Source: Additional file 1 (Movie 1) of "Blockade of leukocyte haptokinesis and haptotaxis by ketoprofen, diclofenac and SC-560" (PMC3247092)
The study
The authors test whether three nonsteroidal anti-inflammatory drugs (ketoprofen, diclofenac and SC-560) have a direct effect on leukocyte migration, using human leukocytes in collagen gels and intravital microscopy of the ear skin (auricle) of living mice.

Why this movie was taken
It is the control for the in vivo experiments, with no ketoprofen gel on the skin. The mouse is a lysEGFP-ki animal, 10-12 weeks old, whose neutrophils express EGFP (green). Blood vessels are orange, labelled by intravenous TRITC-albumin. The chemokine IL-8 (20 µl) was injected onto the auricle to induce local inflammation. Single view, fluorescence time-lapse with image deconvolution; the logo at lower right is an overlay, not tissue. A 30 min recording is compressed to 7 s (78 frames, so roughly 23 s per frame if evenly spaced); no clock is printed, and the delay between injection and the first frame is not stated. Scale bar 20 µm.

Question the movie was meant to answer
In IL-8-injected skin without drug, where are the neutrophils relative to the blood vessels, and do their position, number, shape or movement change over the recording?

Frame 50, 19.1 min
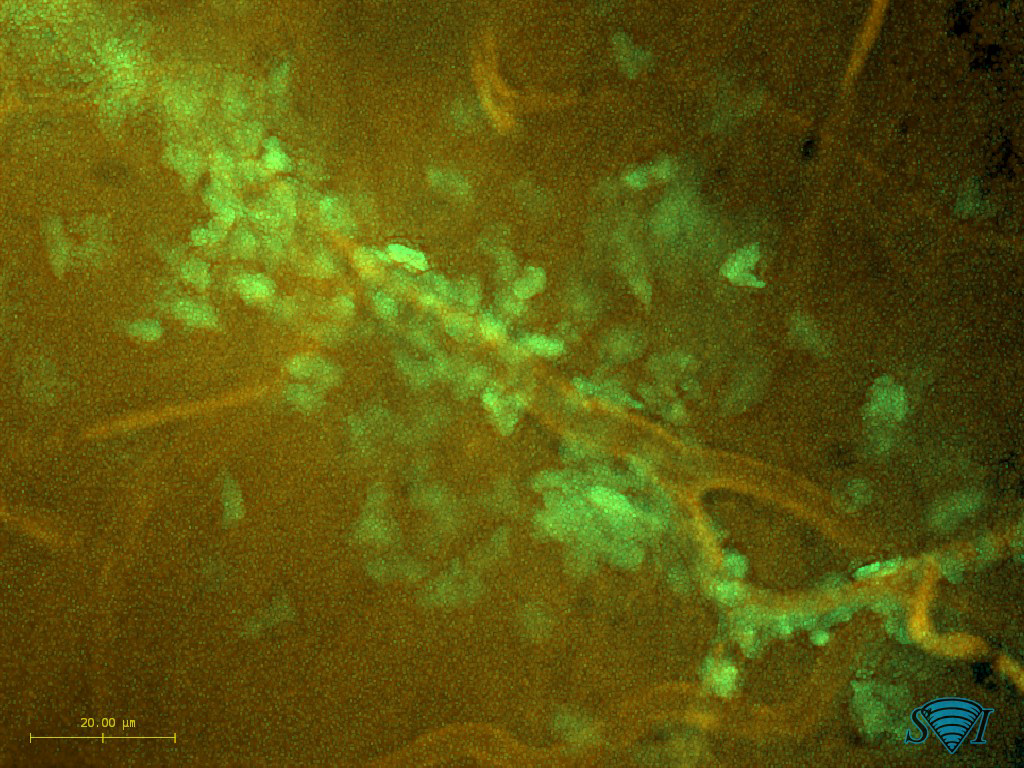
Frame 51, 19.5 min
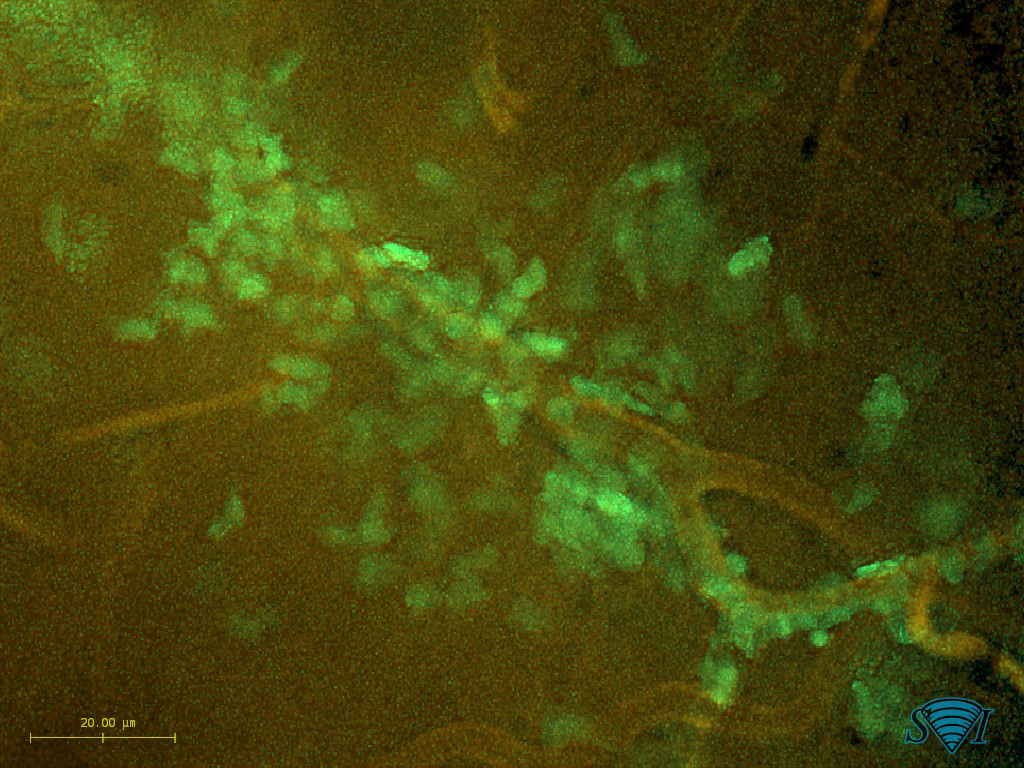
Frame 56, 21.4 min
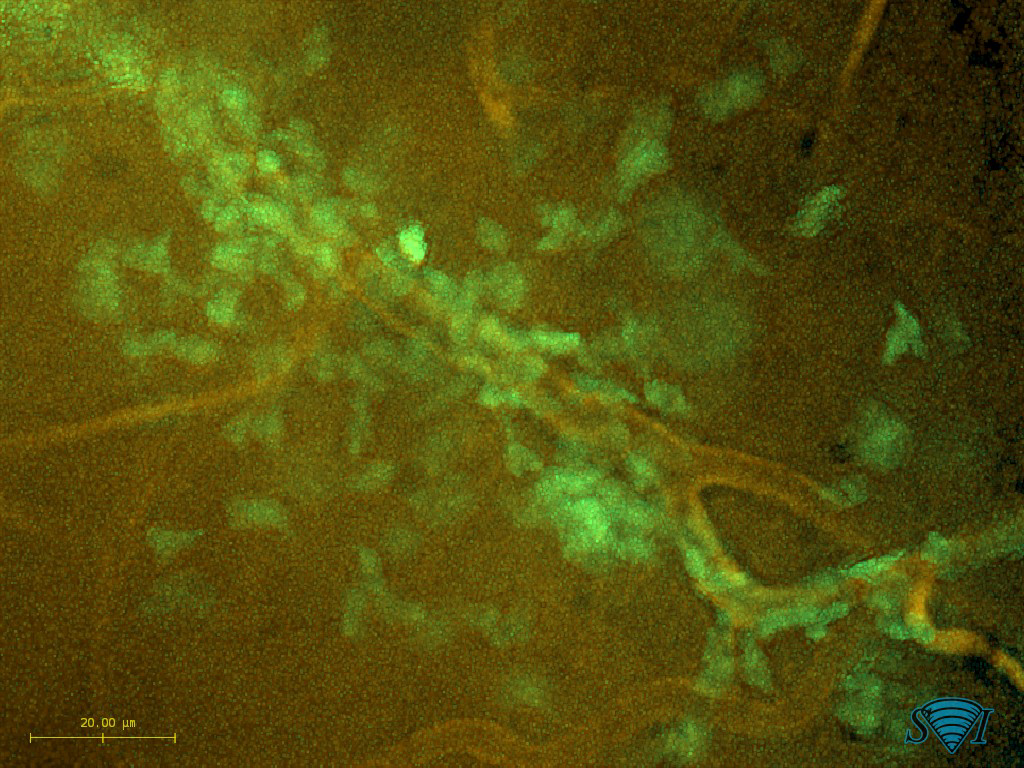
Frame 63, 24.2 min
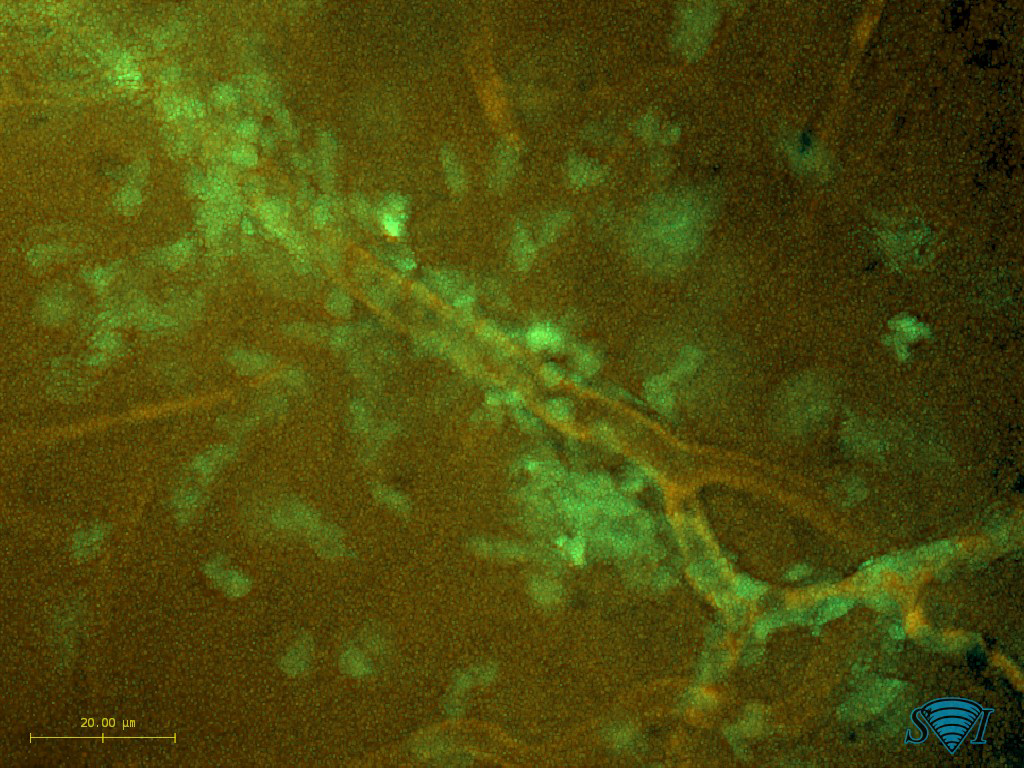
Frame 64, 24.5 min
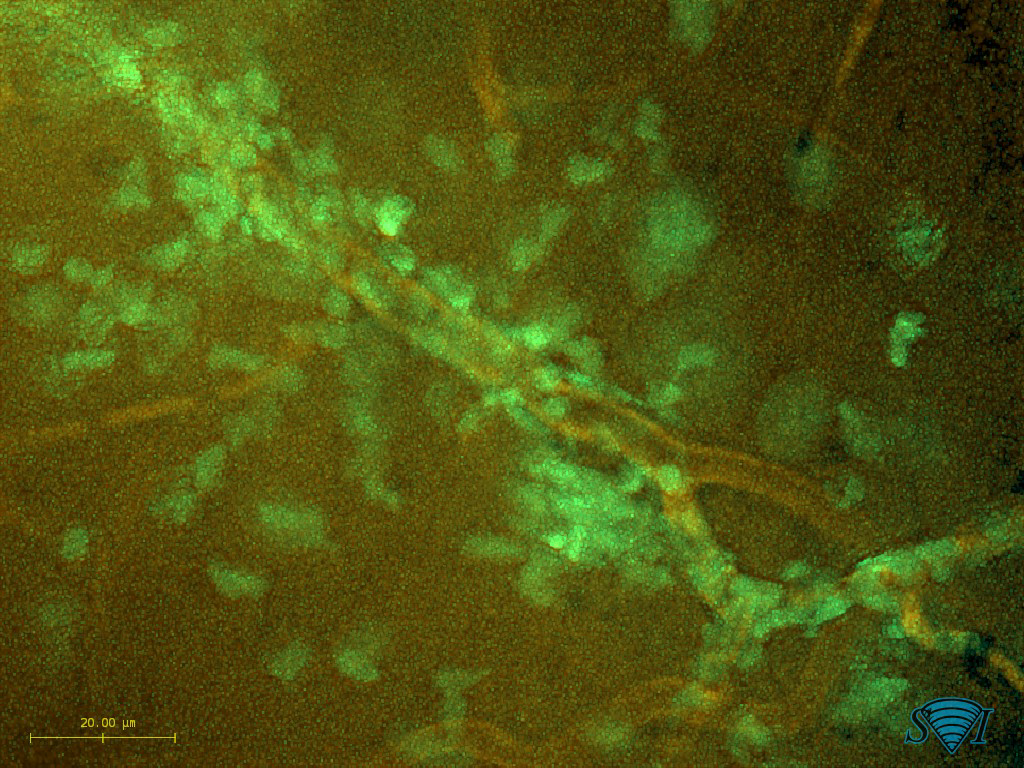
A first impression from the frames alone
One spot on the wall bears a neutrophil-shaped protrusion for about 11 minutes: a stalled exit or a reused exit site. From about 17.9 to 28.8 min almost every displayed frame shows an elongated EGFP-positive body with its base on nearly the same few micrometres of wall, pointing the same oblique way into the dermis. It shortens, rounds and re-extends (part was noted at 24.2 min) while neighbours leave within 1-3 min. From about 4 to 12 min a similar outward finger and fan of cells stood roughly 5 µm back along the same flank. Either one neutrophil is held by its rear and cannot finish leaving, or successive cells use one permissive gap. Preferred exit sites and rear retention at the basement membrane are known in other tissues. Which applies here is inference, because the body cannot be proven to be one cell.

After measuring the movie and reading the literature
Neutrophils linger at one spot on vessel wall
In one film of inflamed mouse ear skin, a single spot on a small vein's wall carried a neutrophil-like body for most of half an hour, and three cells seemed to part from it in turn, but whether cells prefer that spot could not be shown.

Whether neutrophils prefer this exit spot could not be shown. Two automated exit tests found no convincing excess there, and both were poor at recovering a departure visible by eye. Depth and wall structure, which a proof would need, were not recorded.

What is seen is clear. In IL-8-inflamed ear skin, a green, neutrophil-like body sits on the upper-right flank of the venule in 29 of 29 frames from 47 to 75. After drift removal its brightest point varies by 0.6 µm sd along its axis, while its tip grows by about 4 µm, retracts by frame 60 and extends again. It is the steadiest bright position on that flank. The spot is occupied in 88% of all 78 frames, longer than first reported. The earlier finger is a second site 7.6 µm away. The contrast with fast-leaving neighbours fails: 15 wall-adjacent tracks last at least 5.8 minutes.

Is it one stalled cell or a succession? Three separations were picked by eye, around frames 1-5, 27-33 and 63-72. In 3 of 3, brightness passes outward step by step while the base dims by about a third and yet stays clearly above background. A bright body at the wall margin occupies the place between the last two. Over the whole film this favours several cells in turn, at about 50%. Only one separation falls in the first reader's window, however, and from frame 46 to 63 the outline is continuous, which fits a single cell held for 6-7 minutes. Two of the three departing bodies are blurred and may have passed at another depth. Crowding and projection therefore remain serious rivals (about 23%), as does one cell held throughout (about 22%). That any cell crossed the wall here, and what held it, is untested.

Early frames show a thin capillary meeting the venule within 2-3 µm of the spot. This is one site noticed afterwards, with about an 11% chance of coincidence, and may be only an overlap in projection.

The ketoprofen movie has almost no neutrophils. The source paper shows this field in Figure 3D but describes neither exit sites nor retention in its text or four figures. Hyun and colleagues already filmed a neutrophil elongated for over twenty minutes, with three cells then leaving the same site within five; mast-cell-linked hotspots and delayed rear detachment are also published. What remains is an unlabelled skin example of a known behaviour.

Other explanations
1. One neutrophil held by its rear throughout f47-75: about 22%. For: steady base, smooth outline to f63. Against: 1 separation in this window (f64-71) after which the base is dimmer but still occupied; but if that body was an unrelated passer-by this rival stands.
2. Crowd packing and projection, unrelated cells at different depths: about 23%. For: several other fixed bands, single view, no demonstrated excess of exits. Against: the steadiest position of the flank, and 3 of 3 separations dim the base.
3. Resident EGFP-positive macrophage or monocyte (LysM is not exclusive to neutrophils): about 5%. For: fixed place. Against: it refills and varies like neighbouring neutrophils.
4. Drift, fixed autofluorescence, repeated frames: <1%.

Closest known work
Nearest, PMC6456621 (opened; Hyun 2019): LysM-GFP cremaster venules, two-photon. Hotspot = at least three neutrophils through one site, 1-2 per 100 µm; cells stay in the wall >20 min; three left one hotspot II within <5 min after the first had been elongated for over 20 min. Same: prolonged protrusion then departures at one place. Differs: muscle, other stimuli, 3D with wall label. Left as new: only an unlabelled IL-8 ear-skin example, plus an unproven overlap with a capillary junction.
PMC9672103 (opened; Joulia 2022): hotspots near mast cells, >3 consecutive cells, about 2 per 300 µm; ear skin by static counts.
PMC10431918 (opened; Andreata 2023): Lyz2-GFP cells after intradermal IL-1β show delayed rear detachment and elongation; no reused site in the passages read.
PMC3448630 (opened): enlarged low-matrix regions and pericyte gaps as gates.
PMC8437435 (abstract only): junctional membrane protrusions as hotspots.
Two searches aimed at branch points found no paper on capillary-venule junctions as exit sites; the search covers only open titles and abstracts.

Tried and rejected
Drift as cause: rejected. Exit tracking, four settings: no excess here (p 0.29-1.0) or anywhere (largest window p 0.33-0.95); it did not clearly recover the visible f64-71 departure and, in three of four settings, also counted 3-9 inward moves. Outward-motion energy: highest in the site's bin but barely above neighbours, not significantly related to wall brightness (rho 0.37, p 0.33), control only at the 90th percentile; inconclusive. Synchrony with the second band: none. Body lying inside the capillary: unlikely, it points horizontally while the capillary runs steeply upward. Fig. 3D 60 min panel: too coarse to locate the spot.

